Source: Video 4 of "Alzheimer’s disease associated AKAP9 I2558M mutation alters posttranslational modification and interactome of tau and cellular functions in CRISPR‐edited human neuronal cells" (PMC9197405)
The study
The authors use CRISPR to introduce AKAP9 I2558M, a rare variant associated with Alzheimer's disease, into human SH-SY5Y neuroblastoma cells that stably express P301L mutant tau. They differentiate the cells into neuron-like cells and compare tau and cell functions with AKAP9 wild-type cells.

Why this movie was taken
It is one of four live recordings of oxidative stress (wild type or I2558M, each with vehicle or N-acetyl cysteine, NAC, an inhibitor of reactive oxygen species). This one is I2558M with NAC: 50 µM for 1 h, then 5 µM CellROX Orange, an oxidative stress dye, for 30 min, then washing. Single panel from an IncuCyte live-cell imager at 37 °C: grey transmitted-light image with a yellow overlay, which is most likely the CellROX Orange signal (no colour key is given). One image every 15 min, printed clock 0 to 1 h 30 min. Scale bar 200 µm; field 0.88 x 0.65 mm.

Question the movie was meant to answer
How much oxidative stress signal is there in NAC-treated I2558M cells, where is it, and does it change over 1.5 h?

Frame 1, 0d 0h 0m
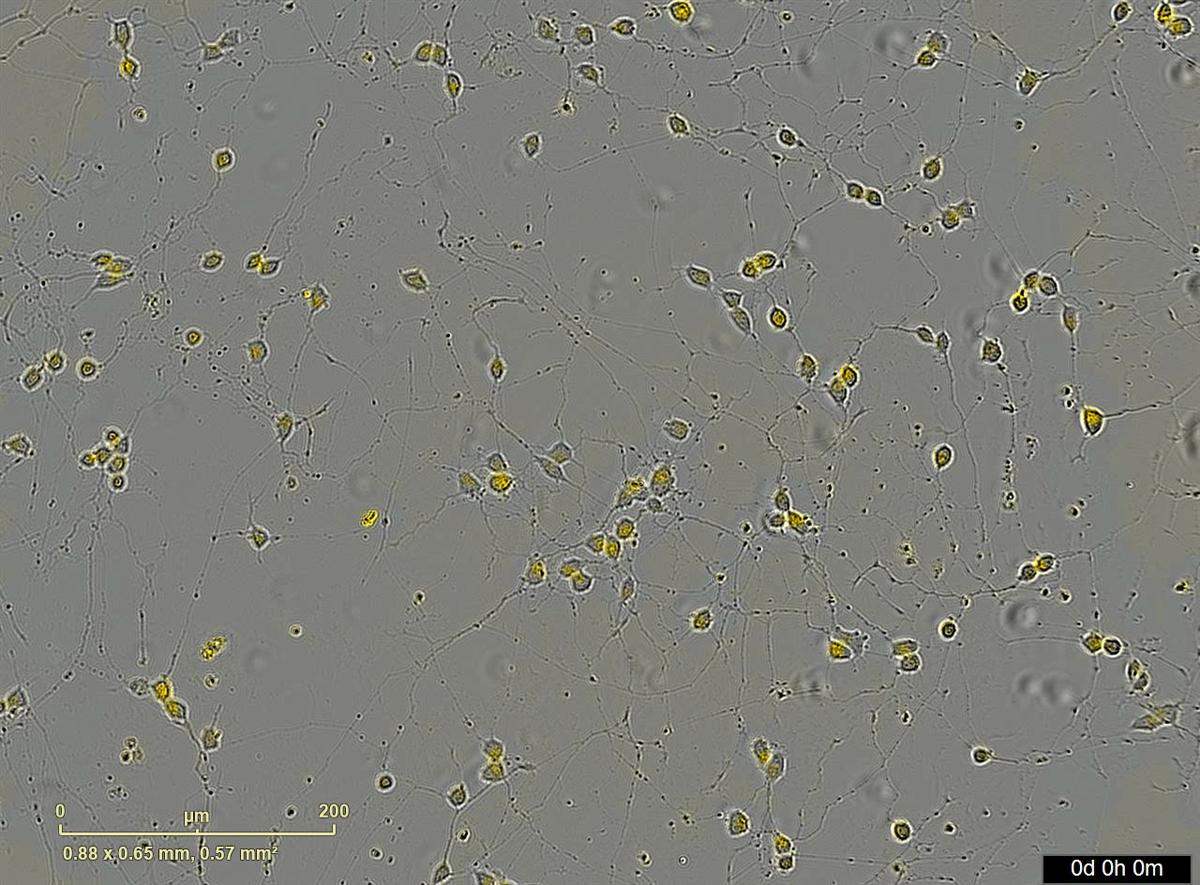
These are human SH-SY5Y neuroblastoma cells differentiated into a neuron-like state, carrying P301L tau, which binds microtubules poorly and aggregates readily, and AKAP9 I2558M. AKAP9 is a scaffold known from other work to hold PKA and other signalling enzymes at the centrosome and Golgi. Mitochondria and oxidases constantly make reactive oxygen species, which glutathione and antioxidant enzymes remove; NAC scavenges some directly and supplies cysteine for glutathione. CellROX Orange enters live cells and fluoresces once oxidised, so the movie probes how much oxidation persists despite NAC.

At time zero the cells have compact bodies, single or in small clusters, and long, thin, branching neurites that form a sparse network. Oxidised dye is already present in many cell bodies, so NAC has not abolished the signal, although only the vehicle recording can show whether it lowered it. Touching neighbours differ strongly, suggesting cell-to-cell differences in oxidant load or dye uptake. The neurites show almost no signal, probably because they hold little cytoplasm and few mitochondria, although weak signal could fall below the display threshold. Some neurites are beaded, some cells are rounded, and a few granular, neurite-free bodies also carry signal; these last are probably dying cells or remnants, and should not be counted as healthy, stressed neurons.

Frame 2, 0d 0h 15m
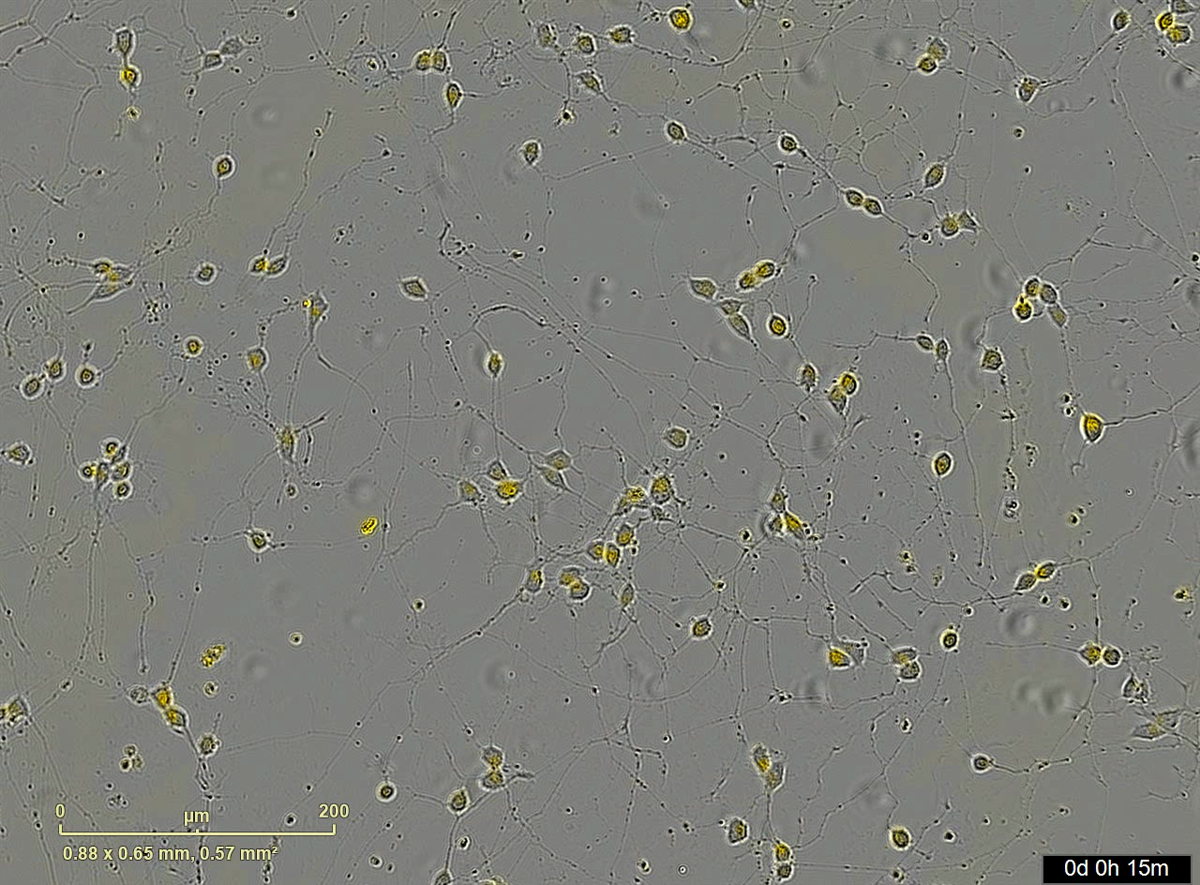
The cells lose some of their oxidised CellROX signal over these 15 minutes: most labelled bodies dim, typically by about 14% against their surroundings, while the same cells remain the strongest and no new group lights up. There is no oxidative burst. The fall could be oxidised dye leaving cells after the wash, bleaching, or fewer oxidants turning dye over; the dye alone cannot separate these. One bright, neurite-free remnant in the left half of the field does not dim clearly, so dye loss from living cells is a reasonable guess.

The cells themselves remain mobile. Above the bright, triangular neuron, a weakly labelled cell body has moved about 10–15 µm into contact with its cluster, while a long process still trails back toward that neuron. This is probably actomyosin and microtubule-driven movement of the soma, though neurite tension could also pull it. Near the lower right, two compact bodies have become an irregular, spiky profile; spreading or early degeneration could explain it. The neurite network otherwise persists, still almost signal-free, with no widespread retraction, so most cells tolerate this oxidant load so far.

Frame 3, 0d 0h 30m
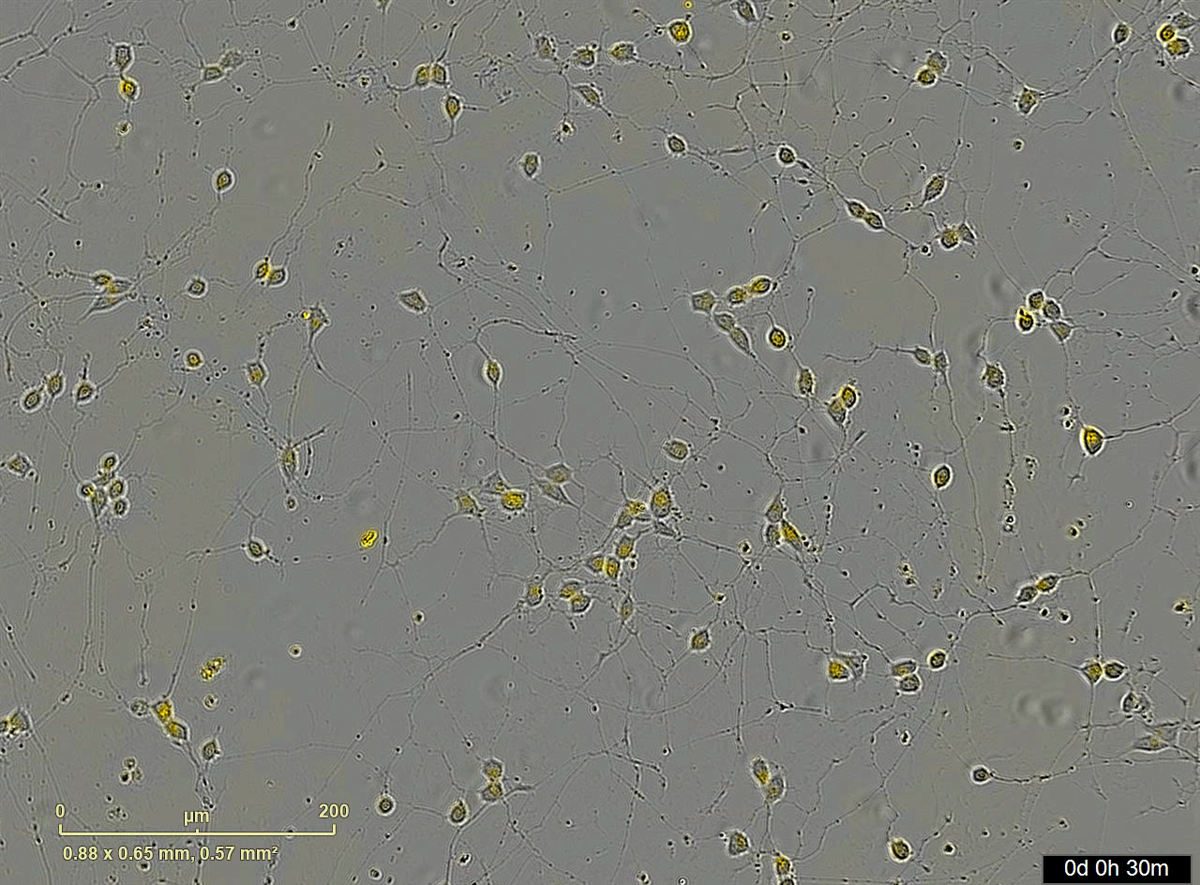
The cells go on losing oxidised CellROX signal while continuing to crawl. About four in five labelled bodies dim again, leaving a typical one at roughly three quarters of its starting level, although the order from strong to weak cells is largely kept and no new group lights up. A decline shared by most cells, strong and weak alike, looks more like loss or bleaching of dye than separate redox events in individual cells, but falling oxidation cannot be excluded.

After allowing for a shift of the whole field, individual somata have moved roughly 5–10 µm. A rounded, labelled cell in the lower right has approached a neighbouring pair, and one of two strongly labelled partners above centre has slid toward a weakly labelled chain, widening the gap behind it. Actomyosin contraction or tension in connecting neurites could drive both. The cell that joined the cluster above the triangular neuron remains there and looks more angular, probably from new adhesion. Elsewhere a splayed process tip has narrowed, but the main neurites persist without widespread retraction.

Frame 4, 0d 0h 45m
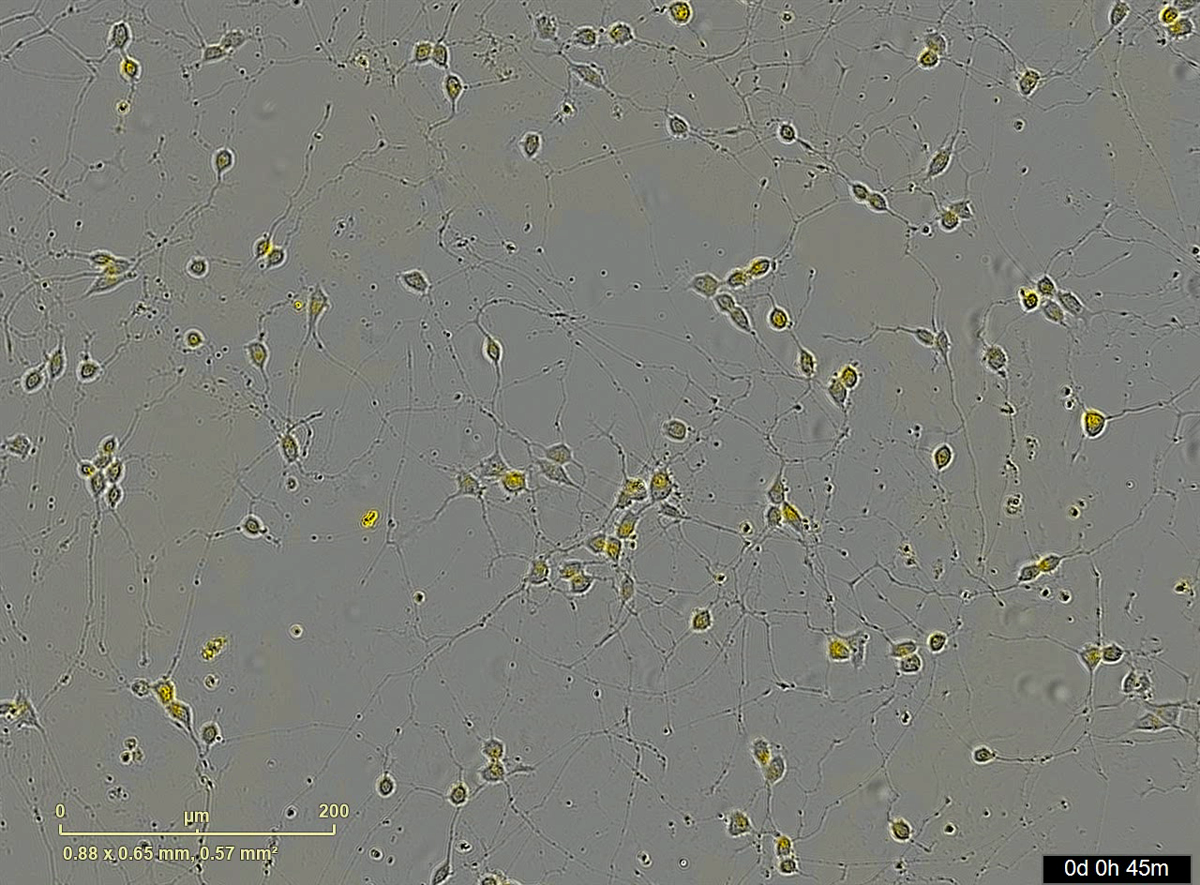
The cells keep rearranging their contacts and processes as their oxidised CellROX declines further, to roughly two thirds of the starting level in a typical body. The same somata remain strongest, including the large neuron in the right half of the field, and no new population lights up. About three quarters of labelled bodies dim in this step, so the loss is shared, though unequal. The neurites remain almost signal-free.

The cluster above that neuron has reorganised. Its brightest cell stays nearly in place, while a paler member shifts by about 16 µm and now lies, elongated, at the outer edge. The more strongly labelled of the two mobile members, probably the cell that arrived earlier, stays on the side facing the neuron. The contacts are evidently not fixed, probably reflecting adhesion turnover and actomyosin tension. Near the central labelled pair, a short, splayed side process has largely withdrawn, while nearby long neurites persist. This looks like local cytoskeletal remodelling rather than general degeneration. In the left half, a labelled particle has separated from an elongating soma; it could be a shed fragment or adherent debris.

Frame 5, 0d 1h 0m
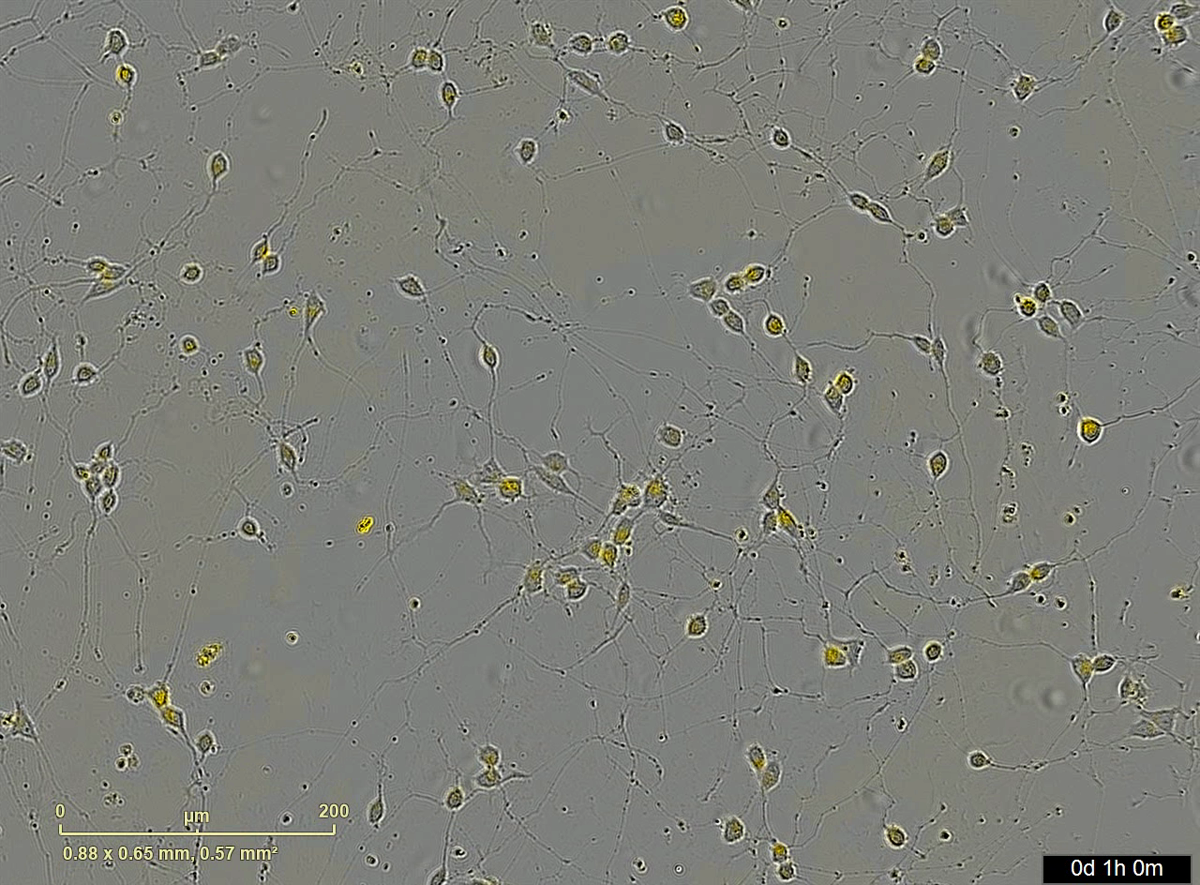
The cells nearly hold their oxidised CellROX over this interval, and their bodies keep changing shape. A typical labelled body stays near two thirds of its starting level, a smaller change than in the earlier intervals, and the strongest somata, including the triangular neuron, remain the strongest. The loss slows here without any rise of new labelled cells, so there is still no oxidative burst.

The clearest change is in a rounded, weakly labelled cell at the lower edge, left of centre. It has become spindle-shaped, and its body has moved about 15 µm beyond the shift of the whole field, while a process still runs back to its old site. It has probably re-adhered and polarised, with actomyosin drawing the soma along. Above the triangular neuron, the weaker cells have spread about 5 µm apart, loosening the cluster, which probably means weaker adhesion between them.

The long neurites persist and stay almost signal-free, so this is local remodelling rather than general degeneration.

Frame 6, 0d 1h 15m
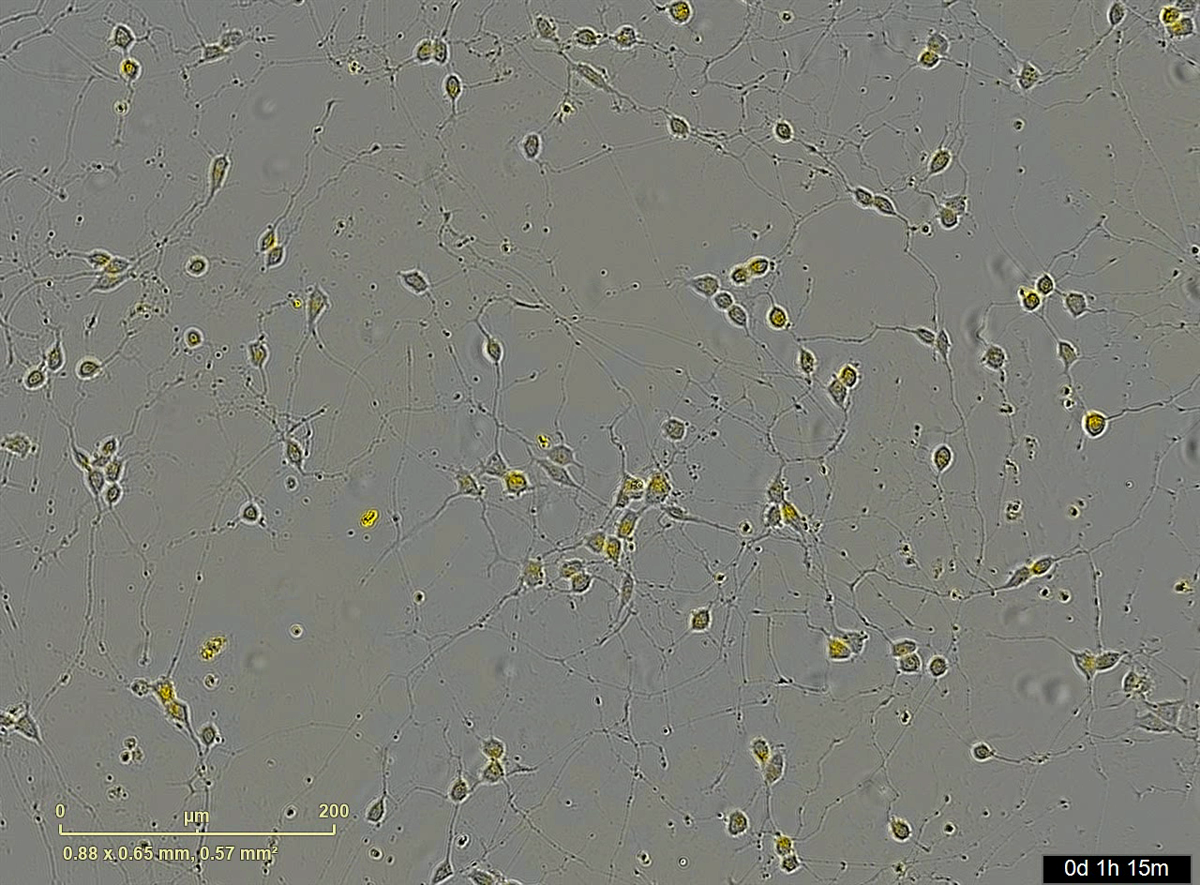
One weakly labelled cell makes the largest move of the recording so far. It leaves the cluster above the triangular neuron and travels about 25 µm toward that neuron, beyond the shift of the whole field, at an average of nearly 2 µm/min. Its soma tapers along a thin process already present an hour in, and a process still joins it to the cluster. This fits soma translocation, with actomyosin and microtubule motors probably moving the nucleus and cytoplasm along an anchored neurite, though neurite tension could help. The position, label and connecting process suggest this is the cell that joined the cluster early on, now going back along the same track.

The triangular neuron stays in place but draws in its short lower branch, from roughly 18 to 10 µm, while its long process remains. It is still among the strongest cells, yet it dims along with most others: about two thirds or more of labelled bodies lose signal, leaving a typical one at just over half its starting level. A slightly higher background makes the exact size of this step uncertain. A labelled granular particle has appeared beside the central cluster, probably debris rather than a newly stressed neuron. The main neurites persist.

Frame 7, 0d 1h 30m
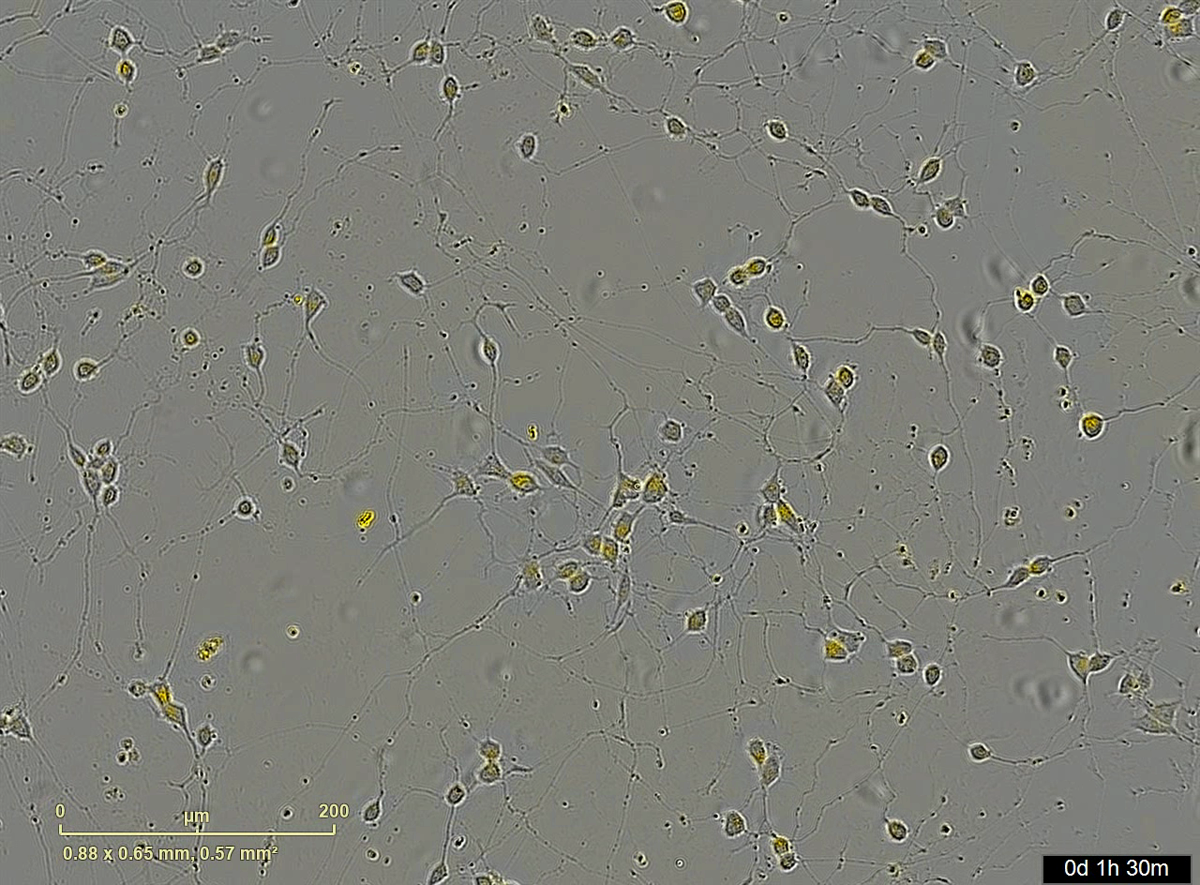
A strongly labelled cell at the left of the central cluster flattens and elongates while remaining strongly labelled. Its compact, many-cornered body becomes lens-shaped, and its centre moves about 8 µm toward the neighbouring weaker cells, so visible oxidation does not stop a cell remodelling. Adhesion along its existing processes and actomyosin tension probably drive this. The triangular neuron loses its short lower branch altogether and now looks rounder, with its long process intact; a highly labelled cell can evidently retract one branch without general collapse.

The cell that made the 25 µm move toward that neuron has nearly stopped, shifting only about 3 µm, and its body looks more compact. One move and one pause fit saltatory soma translocation, known from other migrating neurons (PMC7490296), but cannot establish it. The labelled particle beside the central cluster moves about 10 µm, so it is probably loose debris.

At 1.5 h the signal is still patchy and confined to somata and debris, but a typical labelled body shows only about half its starting level. That is a shared loss of CellROX signal, not proof that oxidants have fallen. NAC's effect, and that of I2558M, still require the companion recordings.

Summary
These differentiated SH-SY5Y cells balance oxidant production by mitochondria and oxidases against removal by glutathione and antioxidant enzymes, which NAC should support. CellROX fluoresces once oxidised, so its level depends on past oxidation and on how much dye stays in the cell. From 0 min, many somata carry signal at very unequal levels, while neurites show almost none. The signal then falls across most of the population, to roughly two thirds by 45 min and about half by 1 h 30 min in a typical labelled body, with a near-pause between 45 min and 1 h. The strongest cells, including the triangular neuron, mostly stay strongest, and no oxidative burst occurs.

Meanwhile, the cells remodel. One cell joins the cluster above the triangular neuron and probably the same cell leaves it, moving about 25 µm between 1 h and 1 h 15 min before nearly stopping. The triangular neuron retracts its short lower branch by 1 h 30 min. Rounded cells become spindle-shaped, one between 45 min and 1 h, and a strongly labelled central cell flattens by 1 h 30 min. Adhesion turnover, actomyosin and microtubule motors probably drive these changes. The main neurites persist, so general degeneration is not visible.

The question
The movie answers where the signal is and whether it changes, but "how much" only in relative terms, because no intensity scale is given. At 0 min clearly labelled regions cover about 1% of the field: strong in a minority of somata, weak in many, almost absent from neurites, and also present in granular debris. That area falls to about 0.4% by 90 min, and most labelled bodies dim after local background is removed. Dye leaving the cells, bleaching and lower oxidation could each contribute.

The fall is not special to NAC or to I2558M: all four recordings end lower than they began, the I2558M vehicle field at about two thirds and both wild-type fields at about three quarters. At 0 min the I2558M vehicle field also shows about 1% labelled area, so these two fields give no clear sign that NAC lowered the signal. The wild-type fields show about 1.3% with vehicle and 2.2% with NAC, but cell density differs and display settings are unknown. One field per condition cannot decide whether NAC lowers, or I2558M raises, oxidation; that needs matched exposure, many fields and exclusion of debris.

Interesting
1. Touching cells in the same medium differ strongly in CellROX from 0 min onward. I am confident of the difference, but not its cause: mitochondrial content, glutathione, tau level, cell health or dye uptake could contribute. A genetically encoded glutathione redox sensor, with mitochondrial and tau markers, could separate these.

2. Somata move along processes, one probably out and back along the same track, and some rounded cells elongate, including one in the upper left by 75 min. The movement is clear; saltatory translocation, or re-adhesion after washing, is a guess. Imaging every minute with nuclear and centrosome markers, with and without myosin II inhibition, would test the mechanism. Wild-type cells would show whether AKAP9, a centrosomal scaffold, matters.

3. A typical labelled body loses about half its signal, yet one bright neurite-free remnant does not fade and another loses only about a fifth. A simple display or lamp change should dim them all, so living cells may export or dilute the dye; confidence is low, because remnants may autofluoresce or hold dye differently. Imaging one field once at 90 min, an unstained well and a dye-efflux inhibitor would separate bleaching, autofluorescence and export.

